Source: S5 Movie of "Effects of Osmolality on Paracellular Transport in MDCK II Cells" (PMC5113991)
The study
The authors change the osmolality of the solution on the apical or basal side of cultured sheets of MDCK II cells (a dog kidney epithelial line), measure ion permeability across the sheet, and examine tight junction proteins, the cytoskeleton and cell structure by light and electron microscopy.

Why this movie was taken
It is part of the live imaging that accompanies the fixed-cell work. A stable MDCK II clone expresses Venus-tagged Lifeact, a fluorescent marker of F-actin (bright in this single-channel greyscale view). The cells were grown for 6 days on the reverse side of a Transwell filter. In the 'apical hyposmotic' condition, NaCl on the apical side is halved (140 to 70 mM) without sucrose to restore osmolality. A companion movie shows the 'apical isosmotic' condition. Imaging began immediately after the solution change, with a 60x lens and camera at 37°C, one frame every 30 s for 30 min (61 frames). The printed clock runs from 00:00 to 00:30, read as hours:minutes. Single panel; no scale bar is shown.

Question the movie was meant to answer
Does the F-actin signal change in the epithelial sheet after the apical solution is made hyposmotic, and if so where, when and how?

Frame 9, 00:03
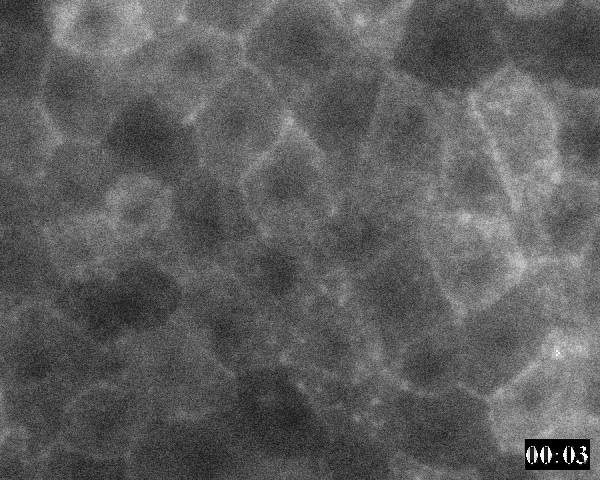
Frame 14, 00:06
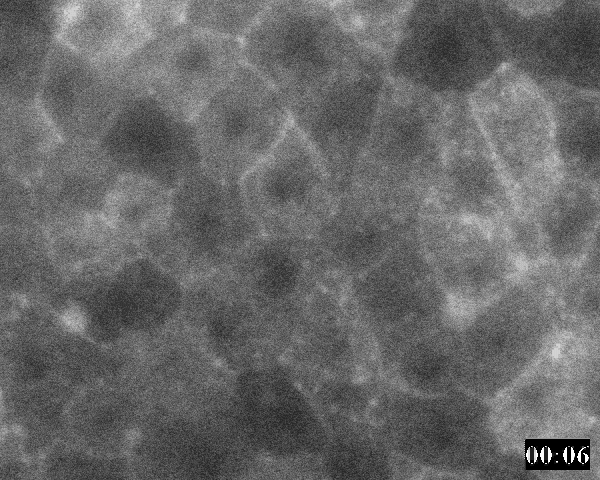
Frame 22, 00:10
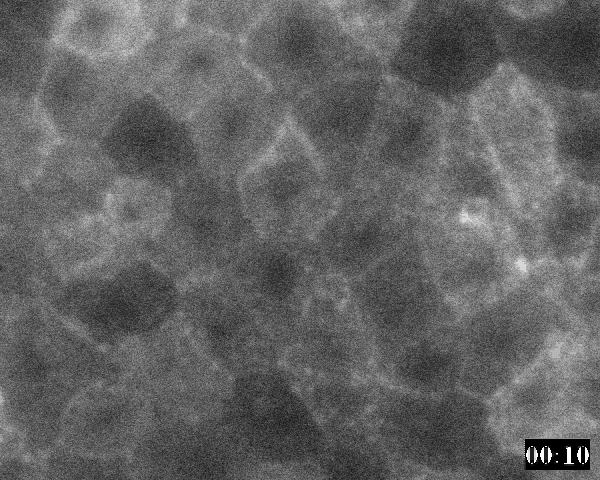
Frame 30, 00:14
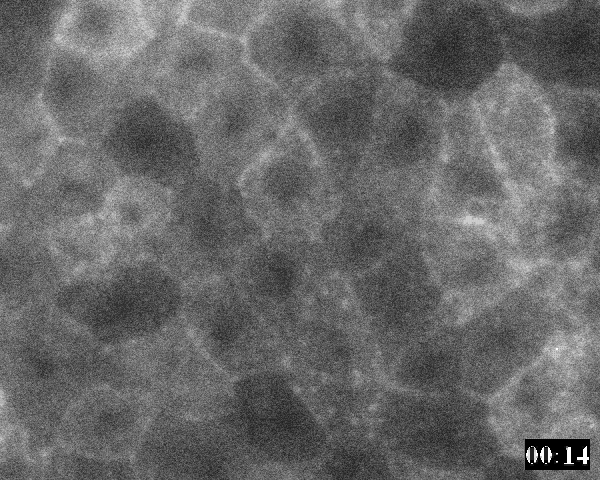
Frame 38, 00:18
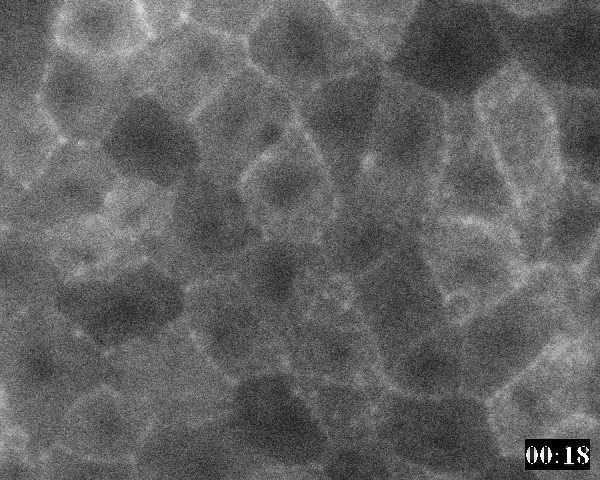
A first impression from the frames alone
An actin-bright contact opens into a lopsided ring, then collapses to a bar and an arc. Frames show the contact brightening first (about 00:08). A dark-centred ring then appears with a bright base on the polygonal cell's edge and a dimmer rim toward the neighbour above. It is clearest near 00:13, flattens to a bar by 00:14-00:15, and then becomes a shoulder arc. Blebs between tight junction strands are reported in MDCK II cells under this gradient (PMC6678979), but the order of events and the asymmetry are not explained. Inference: a pocket may inflate at an already actin-rich or strained contact and push into the neighbour. The actin would then either restrain the pocket or close it, like an inverse bleb. Actin appearing before the visible hole argues against actin being only a late repair response, although a pocket too small to resolve could have come first.

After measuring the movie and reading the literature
Near-even actin ring over an already bright contact
In kidney cells under dilute fluid, one apparently lopsided actin ring at a cell contact is mostly explained by a more even ring of roughly constant size fading in and out over a contact that was already bright; the source paper already reports bubbles of this kind.

First, what could not be done. There is no membrane or fluid signal, so the bleb identity, its driving force and any restraining role of actin are untested. No calls remain to open Fig 7, S2, S3 or S5 Figs, or to run late-frame nulls. Everything specific below rests on one event in one movie.

When the apical fluid of an MDCK II sheet is diluted, the authors report bleb-like structures that come and go at contacts, dark for claudin-2 and bright for Lifeact. The first reader saw, in one of them, actin first, then a lopsided ring, then a bar.

The ring is real, clear by eye from about frame 18 to 30 and best at 27-28. Its bright base is largely a stretch of contact that was bright from frame 1. Subtracting frames 5-14 leaves a complete ring whose upper and lower halves plateau at 0.33 and 0.35. It is not perfectly even: the base sector still gains 0.37 against 0.21-0.26 elsewhere at frames 19-22. The far rim rises at frame 15 and the base at 16, so the base does not lead. Brightening does precede a resolved hole, by one to two frames, but the hole is harder to detect than brightness, so actin before hole is neither shown nor excluded. The fitted radius stays at about 10 pixels; the earliest fit is weak, and growth within a minute could be missed. The 'bar' is best read as the old contact showing again.

As actin fades over frames 29-32 the centre falls below baseline by 0.19, and stays more than two sd low to frame 36. That is about two minutes, possibly three. It could be a pocket without actin, or displaced cytoplasm. Global brightness also climbs at this time, although raw differences fall too.

Other sites do not settle the order. One S6 contact may have brightened first, the S5 corner brightened minutes before its dim ring, and bright patches lay beside another dark circle before it opened. Bright transients number 26 and 20 in the two hyposmotic Lifeact movies and 3 in the single isosmotic one, two of those near the clock; they were not sorted into rings.

The best account is the authors' own bleb-like structure, with actin all round, over an already bright contact. The nearest paper is the source itself. An actin-coated vacuole or a focus effect remains possible; sharpness is about 9% higher during the ring. A membrane marker, apical dye and z-stacks would decide.

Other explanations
(a) First reader: pocket inflates at an actin-rich contact and actin precedes the hole, 0.1. For: the site was actin-rich from frame 1; residual base excess; brightness 1-2 frames before a resolved hole; possible S6 (120,28) case. At the dark circle (272,132) in S5 (frames ~30-45) the neighbouring contact shows bright patches in frames 26-29, so it is not evidence against. The corner site (455,312) brightened at frames ~9-20, returned to baseline by 25, and showed a dim ring at 30-43. Against: rim is not later than base; no radius change.
(b) Intracellular vacuole with an actin coat, 0.1: fits radius and dark remainder; cannot be excluded.
(c) Focus or protrusion crossing the focal plane, 0.1: the mild sharpness rise favours it; a local ring lasting ~15 frames while the right part of the same contact stays flat speaks against it.
(d) Display scaling: global mean rises 91.7 to 114 over frames 28-32 as the ring fades; raw differences fall too (rim minus neighbour 48 to 9), so an additive offset does not explain it. Noise or splice unlikely: ring score 0.65 at frame 28 against 0.12-0.15 before.

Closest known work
Nearest: PMC5113991 (opened, passages and figures), the source: same movie, same bright circular Lifeact structures; what is left is the baseline subtraction, radius and dark remainder of one event. PMC6678979 (passages): review restating bleb formation between TJ strands with actin changes in MDCK II; no dynamics. PMC9944300 (passages): inverse-bleb model in which a contractile actin shell fully envelops an inflating invagination; same complete shell, different cells and geometry. PMC4632591 (passages): actin cortex reforms inside an expanded bleb, retraction 1-2 min; same late actin, but no shrinkage seen here. PMC10656516, PMC8445475: seen in search only, not opened.

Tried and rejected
Raw base/rim ROIs suggested strong lopsidedness; much reduced by subtraction. S6 ring at (224,399): scores 0.27-0.39 at frames 12-16 against null maximum 0.247 from a coarser grid, ring barely above its centre, so it settles neither order nor size (first attempt failed). Withdrawn from my first draft: that dark circles in S5 form without prior actin brightening (never measured, and panels show bright patches beside one), that sharpness shows no change, that no other possible contact-first case exists, that the remainder surely lasts 3.5 min. The event list printed only the top 14 of 26 in S5, which do not include this ring, so whether the detector caught it is unknown; it does catch visible blobs such as (75,320). No scale bar, so sizes stay in pixels.

